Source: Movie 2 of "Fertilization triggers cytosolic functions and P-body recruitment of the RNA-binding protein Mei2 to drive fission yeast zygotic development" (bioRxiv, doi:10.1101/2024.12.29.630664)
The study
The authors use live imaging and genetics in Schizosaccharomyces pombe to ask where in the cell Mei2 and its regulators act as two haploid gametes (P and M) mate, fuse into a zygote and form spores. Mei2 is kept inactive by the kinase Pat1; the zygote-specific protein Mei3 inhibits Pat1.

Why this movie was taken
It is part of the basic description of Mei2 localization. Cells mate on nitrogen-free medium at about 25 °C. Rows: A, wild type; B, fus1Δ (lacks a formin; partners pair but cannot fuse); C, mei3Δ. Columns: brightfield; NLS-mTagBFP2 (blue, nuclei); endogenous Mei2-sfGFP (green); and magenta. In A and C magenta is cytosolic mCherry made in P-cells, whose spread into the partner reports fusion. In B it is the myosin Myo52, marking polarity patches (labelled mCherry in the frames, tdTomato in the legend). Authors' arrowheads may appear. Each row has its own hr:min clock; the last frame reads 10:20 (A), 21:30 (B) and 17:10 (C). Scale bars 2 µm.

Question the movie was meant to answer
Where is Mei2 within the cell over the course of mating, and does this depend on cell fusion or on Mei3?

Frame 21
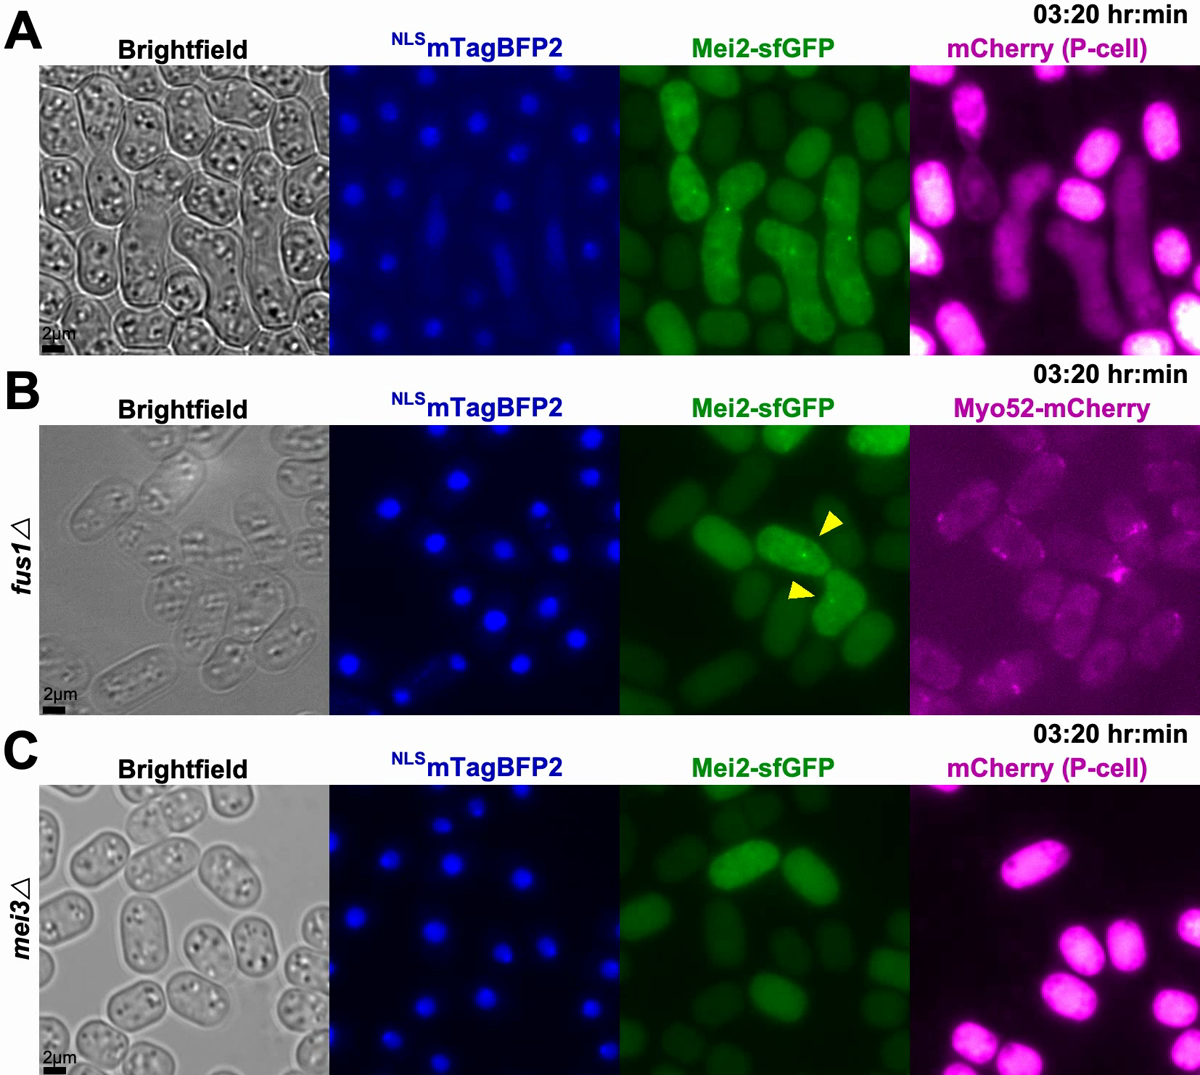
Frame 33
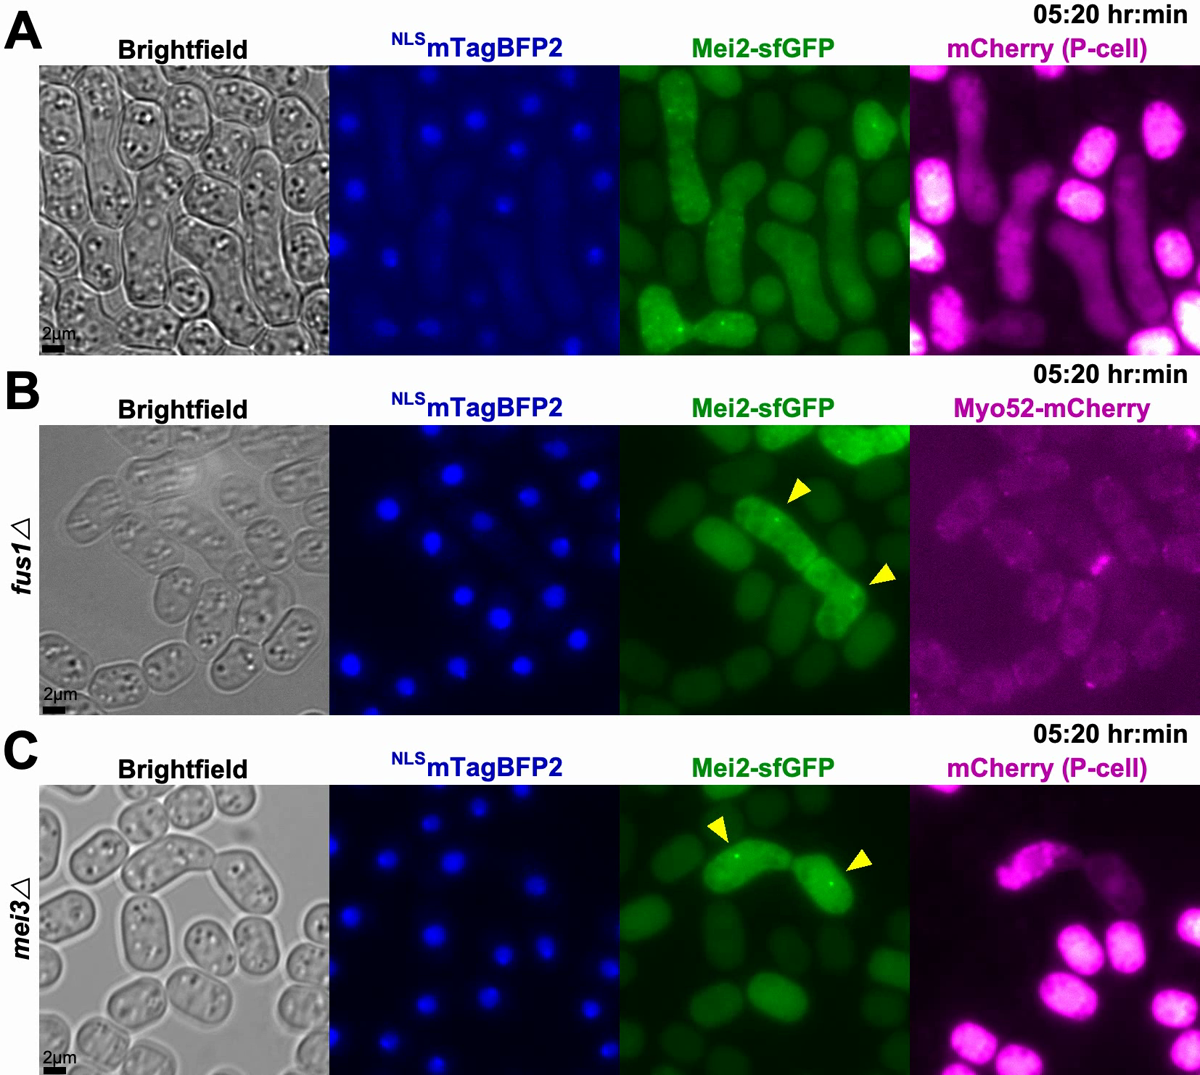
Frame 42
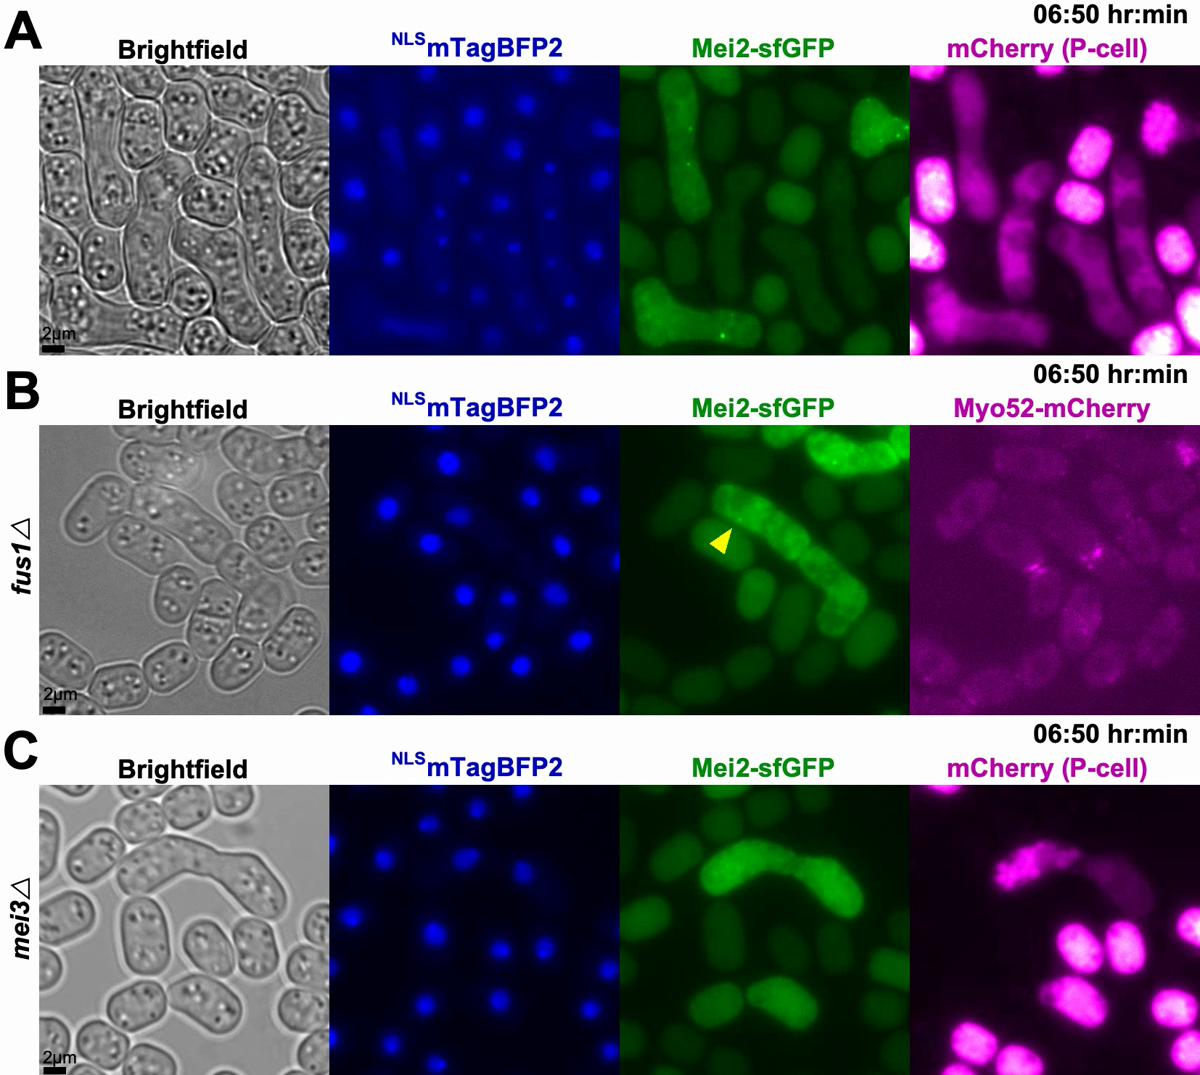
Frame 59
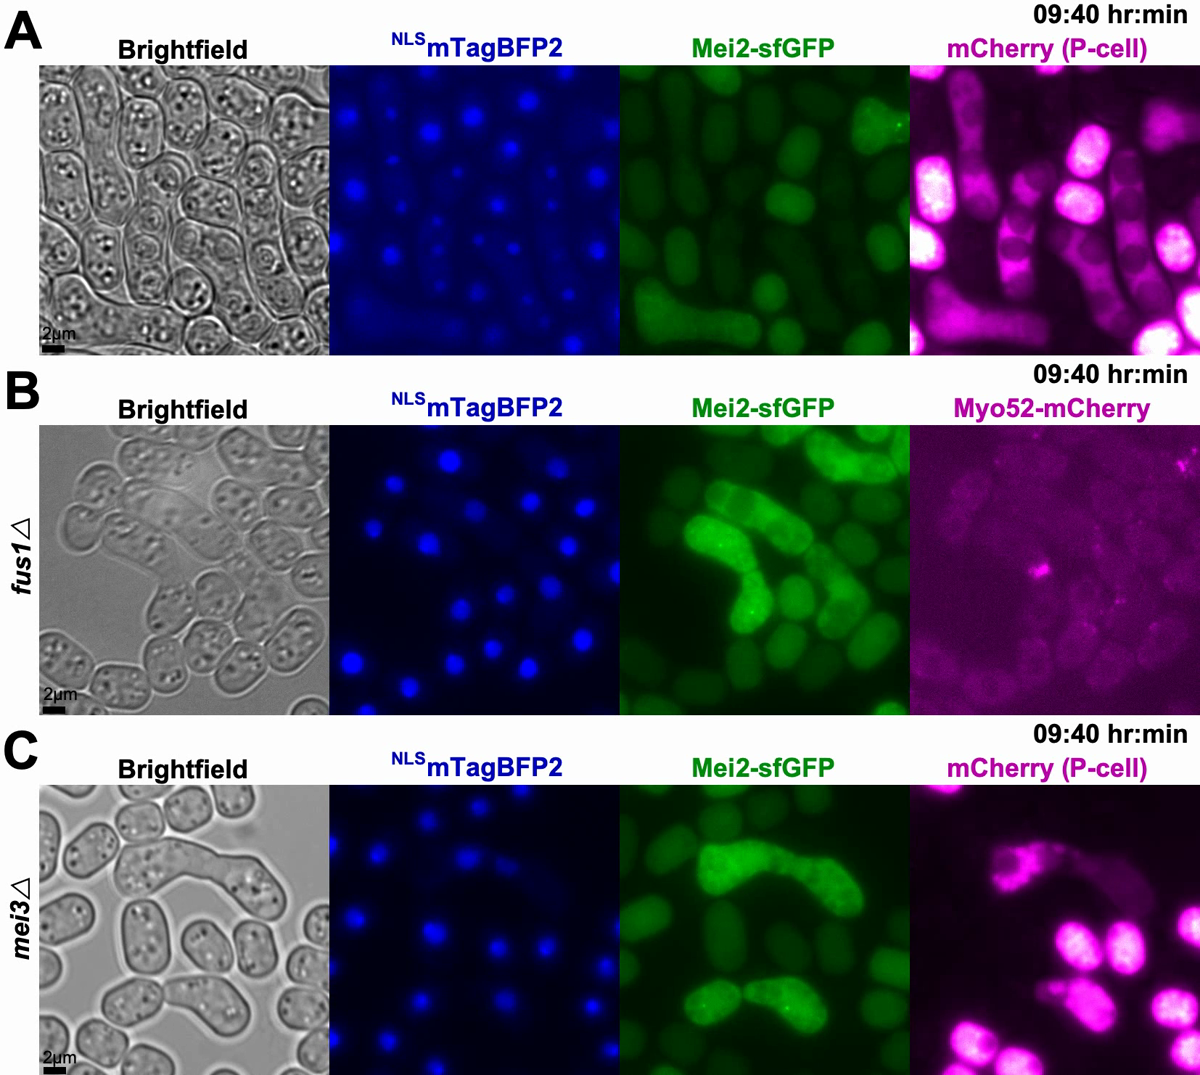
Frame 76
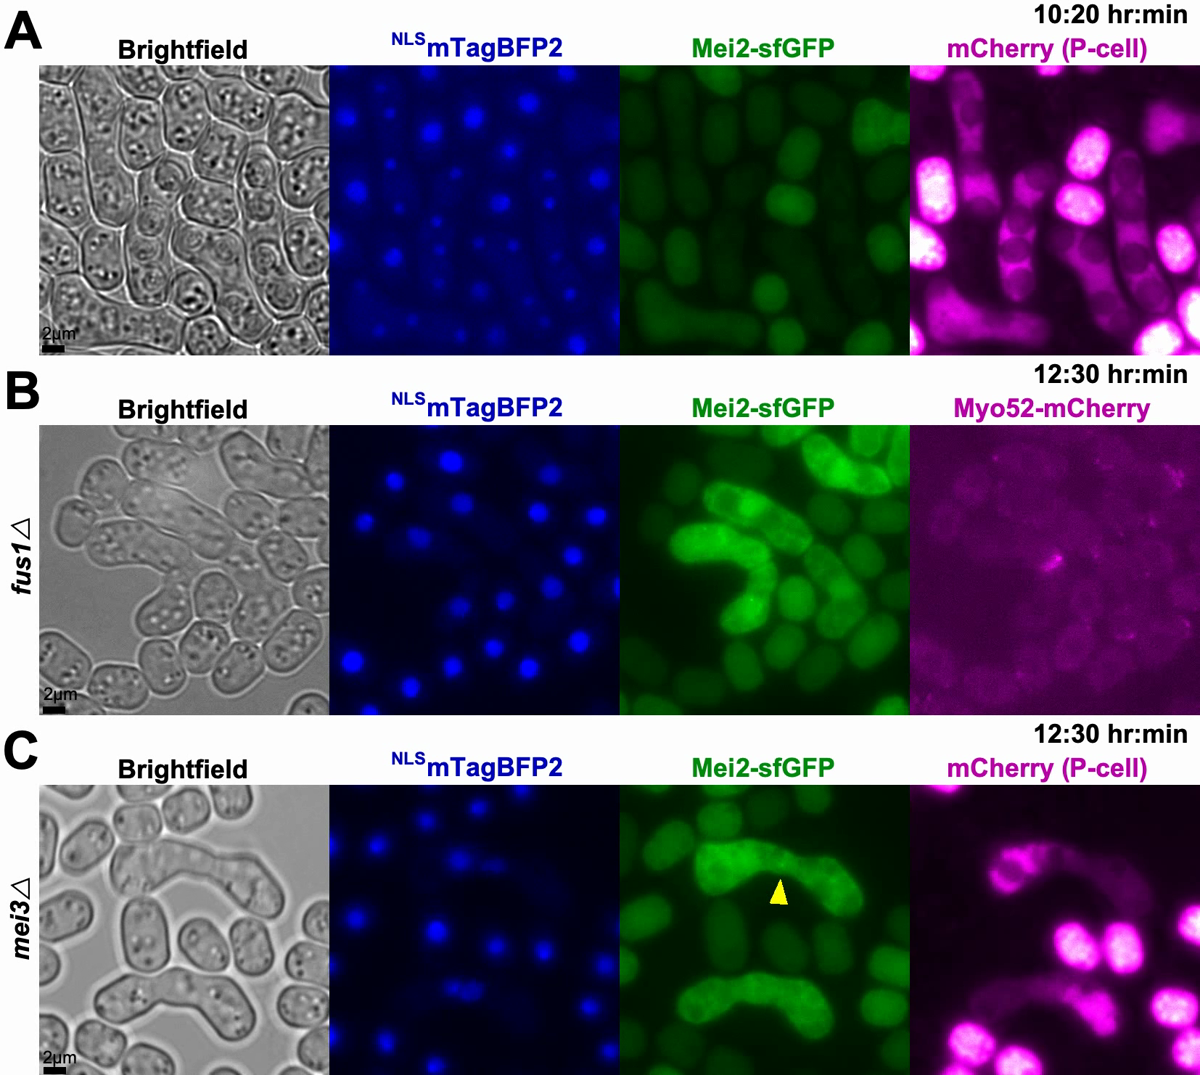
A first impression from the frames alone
Without Mei3, fusion appears to extinguish the Mei2 dots the gametes had already built. Frames: in both mei3Δ pairs a dot forms in each gamete before mCherry transfer, is brightest around transfer, and is gone about 10-20 min later (05:20 to 05:30; 10:10 to 10:20). Unfused fus1Δ partners keep remaking dots for hours, and wild-type dots persist through fusion. Simple failure to assemble does not explain this, because the dot assembles and is then lost at the fusion step. Inference: fusion may itself bring a dot-dissolving activity (for example the end of pheromone signalling, a burst of Pat1 activity, or meiRNA loss) that Mei3 normally counteracts. Mei3 would then be a maintenance factor, not an assembly factor. Only two zygotes were seen.

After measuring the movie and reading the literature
Mei2 dots vanish at fusion without Mei3
In both followed pairs of mating fission yeast lacking Mei3, the Mei2 dots built in the two partner nuclei dropped below detection within about 20 minutes of cell fusion, whereas four normal zygotes kept them; dots can return later without Mei3, and unfused cells lose theirs too in the end, so it is not shown that fusion causes the loss.

Two tests this claim needs could not be run: z-stacks, and dots in mei3Δ partners that never fuse. Cause is therefore untested.

When fission yeast gametes pair, each nucleus builds a Mei2 dot before fusion. What happens to it when Mei3, the zygote-specific Pat1 inhibitor, is missing? In 2 of 2 mei3Δ pairs both nuclei carry dots at mCherry transfer and neither has a detectable one within 20 min: pair 1 transfers at frame 33 and is empty at 34, pair 2 transfers at 61 and is empty at 63. Over frames 2-11 after fusion, four wild-type zygotes had a dot >0.2 in 39 of 40 frames and the two mei3Δ zygotes in 0 of 20 (1 of 20 at >0.15). By zygote this is 4/4 v 0/2, p = 0.07. Real dots implanted into the empty nuclei were recovered in 156 of 156 trials at full strength and 149 of 156 at 70%, but rarely at 35%, so a faint remnant is possible. The nuclei stayed sharp in blue.

Several measurements go against "fusion extinguishes the dots". Weak spots return from about 70 min (authors' arrowheads), and pair 1 scores 6 of 10 at >0.15 in frames 12-21 after fusion, which I set aside by eye only. In Movie 3, with Mei2 forced into the nucleus, one mei3Δ zygote regains dots by 40 min and keeps them in most frames for over two hours; the other regains them after about 100 min, behind saturation. The one measured fus1Δ pair keeps dots for about 3 h but flickers, can lose both in one frame, and at >0.2 then has a ten-frame gap without any fusion.

The reading I keep is narrow: without Mei3 the gametic dot is poorly sustained after fusion, and Mei3 is not strictly required to form or re-form it (50%). Loss of a mating signal explains this at least as well as a dissolving activity; an intrinsic dot lifetime remains open at 25%. Mei3-positive cycΔ5 zygotes keep dots, so G1 arrest alone is not enough, and Fig S2B shows Mei2 does not run out of mei3Δ nuclei. Pat1 activity, pheromone signalling and meiRNA were not measured in mei3Δ here.

The source paper already states that dots in mei3Δ zygotes are "unstable, disappearing and reappearing", citing this movie. Fig 2C jumps from 0 to 150 min. What is left is the timing, from two zygotes. Scoring dots against fusion time in the 18 mei3Δ pairs of Fig S2B, with mei3Δ fus1Δ as the unfused control, would settle it.

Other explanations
1. Intrinsic, limited dot lifetime unrelated to fusion, 25%. For: fus1Δ dots end without fusion, with a ten-frame gap at >0.2. Against: fus1Δ bout 19 frames v mei3Δ 4 and 7, both ending within 20 min of fusion. Deciding control, unfused mei3Δ, is missing.
2. Focus or nuclear movement, 10%. For: dots flicker before fusion and in fus1Δ, sometimes in both partners at once; plane or projection is not stated for this panel. Against: 6 and 21 consecutive empty frames, blue nuclei still sharp, wild-type dots visible in moving nuclei.
3. Contrast masking by nuclear Mei2, 10%. For: N/C rises in Fig S2B; strong in Movie 3. Against: in Movie 2 N/C was 1.1-1.2 and fell to about 1.0, and implants were found.
4. Bleaching, scaling or other, 5%. Against: cell green remains high and neighbours unchanged by eye.
Passive v active versions of the best explanation (35% v 15%) cannot be separated here.

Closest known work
Nearest: the source preprint 10.1101/2024.12.29.630664 (passages and three figures opened). Same cells and same instability without Mei3; left as new is only the timing, loss within 20 min of fusion in 2 of 2 pairs.
PMC4077057 (passages opened): Mei2 dot needs meiRNA at sme2; Pab2 suggested in meiRNA dot maintenance. No mei3Δ fusion timing in passages read.
PMC6789587 (passages opened): review of the Mei2 dot in premeiotic S and prophase; no mei3Δ fusion timing in passages read.
PMC7815208 (passages opened): mei3Δ zygotes do not sporulate and re-fertilise; no Mei2 dots in passages read.

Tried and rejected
A broad difference-of-Gaussians score picked up vacuole edges and did not separate the P1 dot; replaced by the local-median score. A first control run returned nothing; redone as a check. fus1Δ box F2 overlaps F1 and duplicates spots at 50-61, so it is not used: one fus1Δ pair only. Nuclear-scored spots at 48-59 of mei3Δ pair 1 set aside by eye as vacuole-edge texture; the counts are given above. Movie 3 saturates after fusion (max 255 at frames 14-19), so its gap is not used as quantitative support. Not possible here: z-stacks, unfused mei3Δ dots, faster imaging, scoring the authors' other mei3Δ pairs.

